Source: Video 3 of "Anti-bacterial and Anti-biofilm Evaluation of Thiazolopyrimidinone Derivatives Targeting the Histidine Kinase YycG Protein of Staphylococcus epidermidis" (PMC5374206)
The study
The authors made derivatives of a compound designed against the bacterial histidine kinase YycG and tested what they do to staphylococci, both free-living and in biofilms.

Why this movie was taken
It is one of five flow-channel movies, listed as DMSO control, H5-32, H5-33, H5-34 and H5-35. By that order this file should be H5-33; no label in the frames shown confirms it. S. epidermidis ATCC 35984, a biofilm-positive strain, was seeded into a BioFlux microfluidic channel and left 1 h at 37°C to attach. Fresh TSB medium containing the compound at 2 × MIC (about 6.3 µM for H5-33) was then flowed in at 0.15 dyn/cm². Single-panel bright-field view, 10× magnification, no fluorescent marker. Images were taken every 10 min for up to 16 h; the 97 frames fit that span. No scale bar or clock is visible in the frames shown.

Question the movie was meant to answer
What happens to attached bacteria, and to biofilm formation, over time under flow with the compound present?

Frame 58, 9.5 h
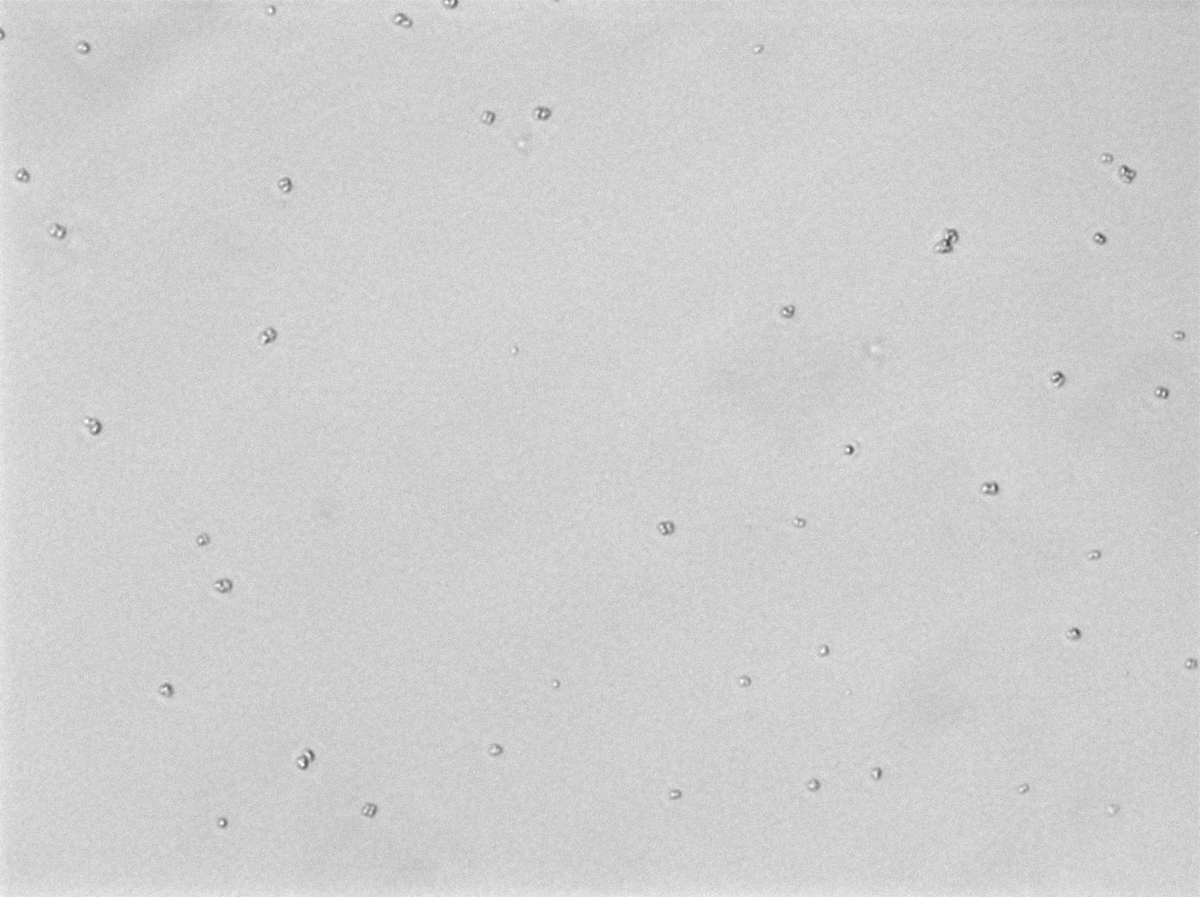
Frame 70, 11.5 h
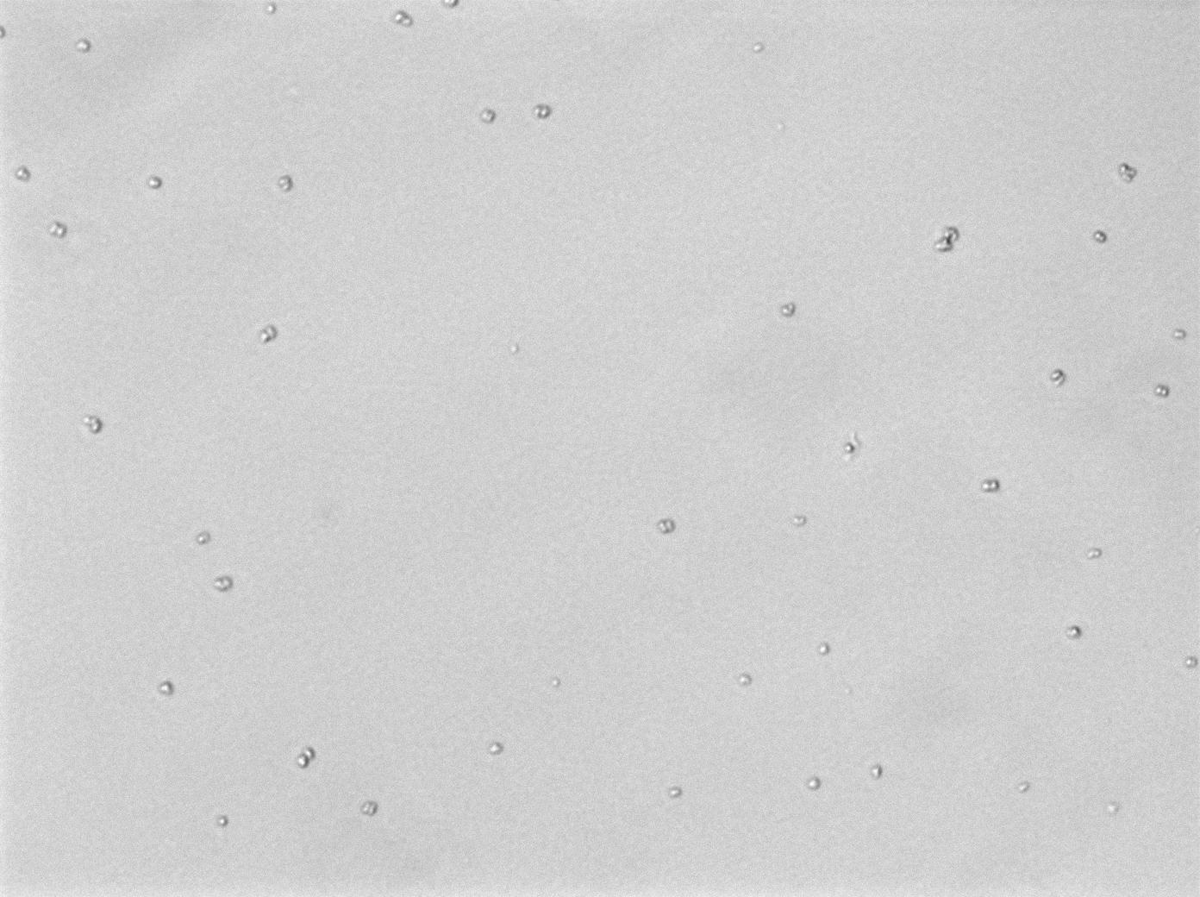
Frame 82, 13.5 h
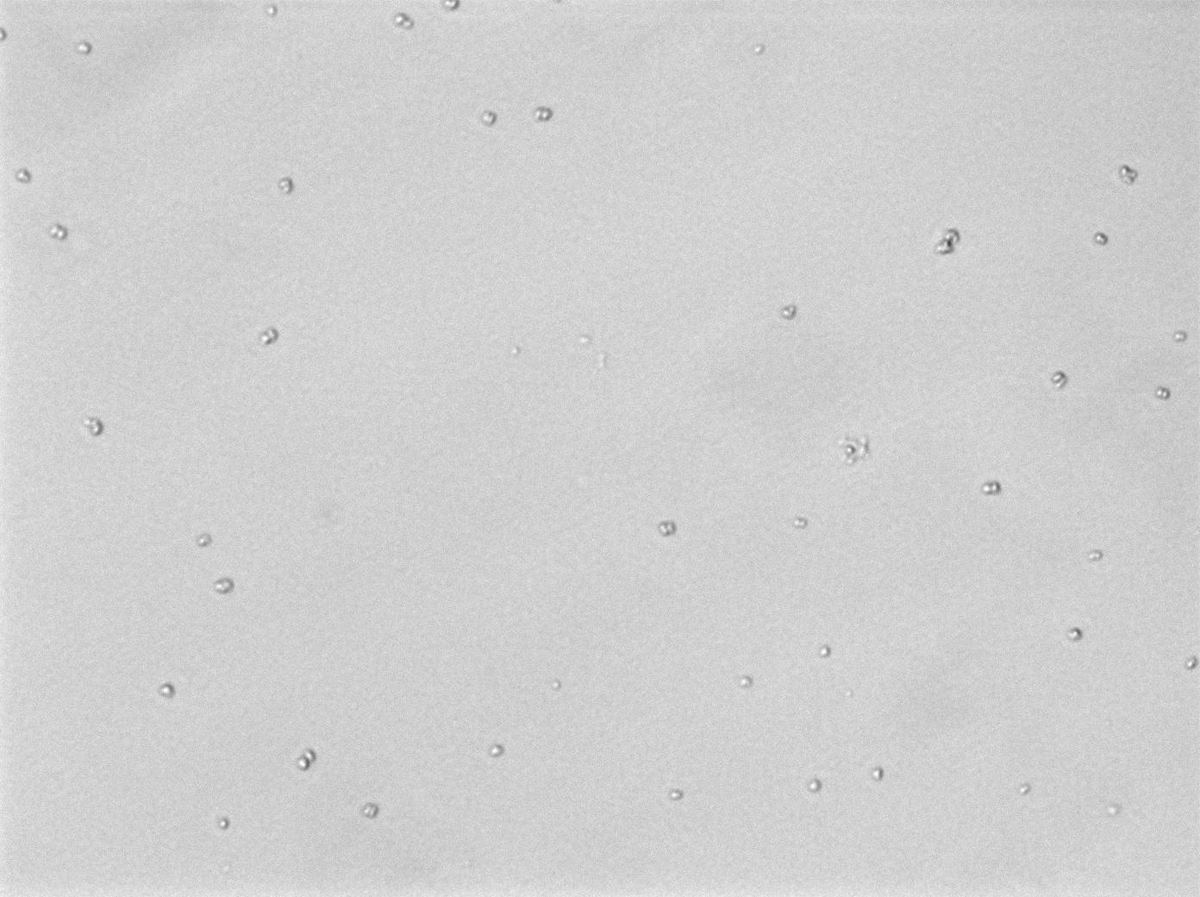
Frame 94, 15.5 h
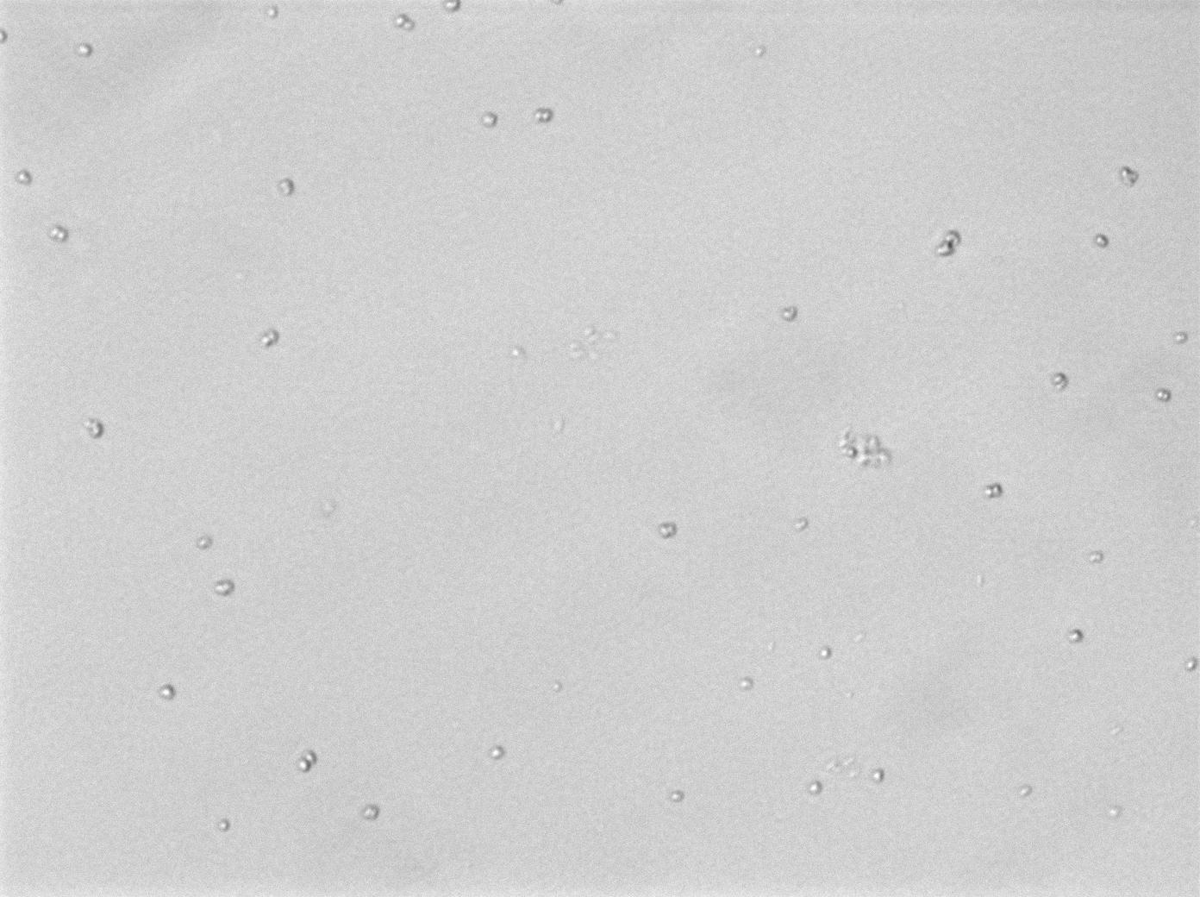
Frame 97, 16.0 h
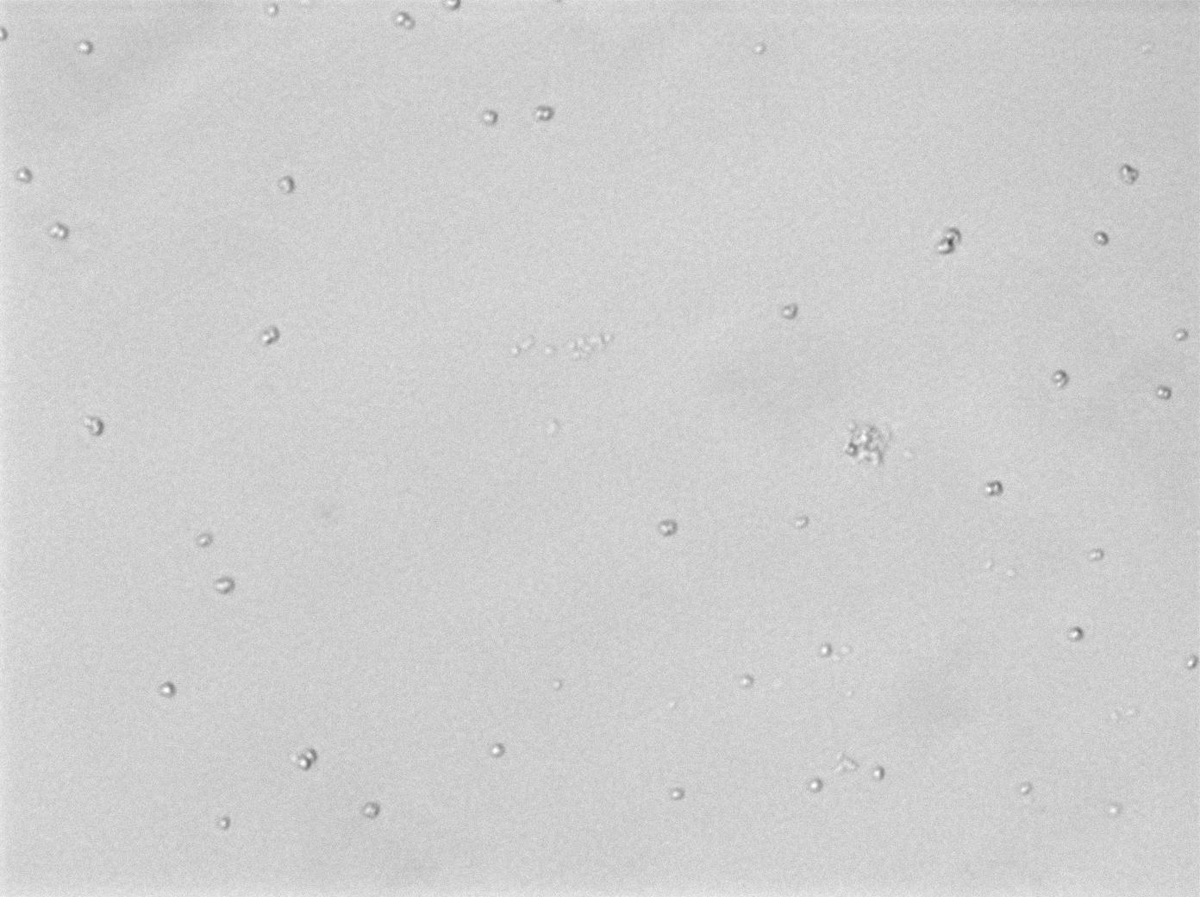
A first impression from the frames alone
A second population of slender, pale bodies multiplies while the staphylococcal founders stay arrested. Seen: a slender body settles by 12.5 h and becomes two (12.8 h), three (13.3 h), about six (15.5 h) and a string of about nine (16.0 h). Two lone rods elsewhere each become two bodies by 15.8 h. Roughly 40 compact founders beside them do not enlarge. Inference: these cells grow in medium holding 2 x MIC compound, so the medium still supports life and the founders' arrest is selective. The tuft, the creeping body and the recruited pair all trail or shift rightward, so flow is probably left to right. The left-of-centre group would then lie upstream of the tuft and could not have been seeded by it, which points to a source further upstream. A contaminant lacking the target is my leading reading. Misshapen or resistant staphylococci remain possible, and local recruitment cannot be fully excluded at 10 min sampling.

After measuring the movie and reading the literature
Unidentified rod-like bodies appear beside arrested staphylococci
Late in a drug-treated flow channel, faint rod-like bodies appear and increase at five followed spots beside staphylococci that do not grow, most likely a contaminating bacterium the drug does not affect, though nobody identified the cells.

What the bodies are was never tested, and division was not watched at short intervals. Neither can be done on these frames.

In this channel attached S. epidermidis is bathed for 16 h in medium with a YycG inhibitor, and the founders stay arrested: the median area of 35 of them does not grow. Late on, something else appears. A slender body lies against one founder by about frame 60, and a tuft grows there. At frame 76 another body appears left of centre on empty surface; it is followed by two, three, and at the end about nine. Counting two lone bodies and a lower-right site, 5 of 5 followed sites end with more bodies than they began, though these were chosen because they were visible. New objects across the field rise from 0-3 to 14-17 per frame. The observation is real.

The series is not clean. Group area dips between frames 82 and 84, a pair merges again in frame 97, focus change inflates founder boxes, and aspect-ratio medians fail to separate these bodies from DMSO cocci. The rod shape rests on the clearest singles.

Similar late bodies occur in 3 of 4 other movies, with a possible increase in only one, the H5-32 channel. There one body is followed by two, then three, but the set jumps between frames and cannot be followed throughout. The DMSO movie cannot serve as a negative: biofilm hides the view, and its frames 68-70 hold pale elongated bodies too.

The leading explanation is a compound-insensitive contaminant, about 65%. The source's Table 2 finds E. coli uninhibited at 200 uM, so a Gram-negative intruder should survive. This is inference: no species, Gram type or source was tested. A tolerant staphylococcus remains possible, because the compound is below its MBC and the tuft starts at a founder. Landing from the flow without growth is also possible, as new objects rise everywhere at once. If the bodies do grow, the founders' arrest is selective; that is likely, not shown.

Flow direction is inferred from DMSO clusters. Upstream creep, as modelled for twitching rods, is only a lead.

In the parts read, the paper and its supplements do not mention these bodies; Figure 3, the only figure of this experiment, shows some unremarked elongated objects under H5-32. Differential sensitivity is already reported, so what is new is small: a caution that these channels may not have been pure. Sequencing or plating the effluent would settle it.

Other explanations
1) Tolerant or resistant S. epidermidis, about 17%. For: 2 x MIC is below the MBC (12.5-100 uM; 4-32 x MIC); the tuft touches a founder; pale elongated bodies also occur in DMSO frames 68-70. Against: the median of 35 founders does not enlarge; the group starts away from any founder; single bodies often have ratio 2-3 and re-orient. Founders were not scored one by one for shape.
2) Recruitment from the flow without growth, about 13%. For: new objects rise across the field together; separate bodies appear between frames; the Video 2 set is not continuous. Against: increases stay local at 5 of 5 followed sites.
3) Debris, lysis fragments or precipitate, about 4%. Against: elongated form, re-orientation, sustained local increase.
4) Optical artefact, about 1%. Focus drift turns founders from dark to bright, but the blank frames show no new body in the group box.
Flow direction is inferred left to right from the DMSO clusters and assumes the same orientation in all channels; upstream movement in Video 2 is only a lead.

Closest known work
Nearest opened: PMC5374206 (source, read in part). Same channels; it already reports that E. coli is not inhibited. What is left as new is only the unreported late rod-like bodies in the treated channels. PMC6787227 (opened, passages): model of rod-shaped bacteria twitching upstream; resembles the leftward shift in Video 2 only if flow runs left to right; no staphylococci, no inhibitor. Not opened, search openings only: PMC4057637 and PMC1660542 (other YycG inhibitors), PMC9210968 (Wal disturbance changes morphology in C. difficile). One search on contamination of microfluidic biofilm channels returned no matching case; that is not evidence that none exists.

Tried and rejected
Runs 13 and 18 gave no output and are not used. The automatic count did not confirm Video 5 (0-1 object per late frame) and gave 0-5 with little trend in Video 4 (frames 46-97); Video 2 rises to 7 but includes shifted or lost founders. Aspect-ratio medians do not separate the populations (1.50 v 1.41). My earlier statement that one Video 2 set travelled 340 px together is withdrawn: jumps and a separate body near x=232 in frame 93 break the identity. My earlier statement that DMSO late arrivals look unlike these bodies is withdrawn for frames 68-70; the DMSO shape measurement used frames 57-61 only. My earlier statement that no founder becomes slender was not tested one by one. The first reader's upstream-seeding argument depends on an inferred flow direction. Growth rates are approximate.

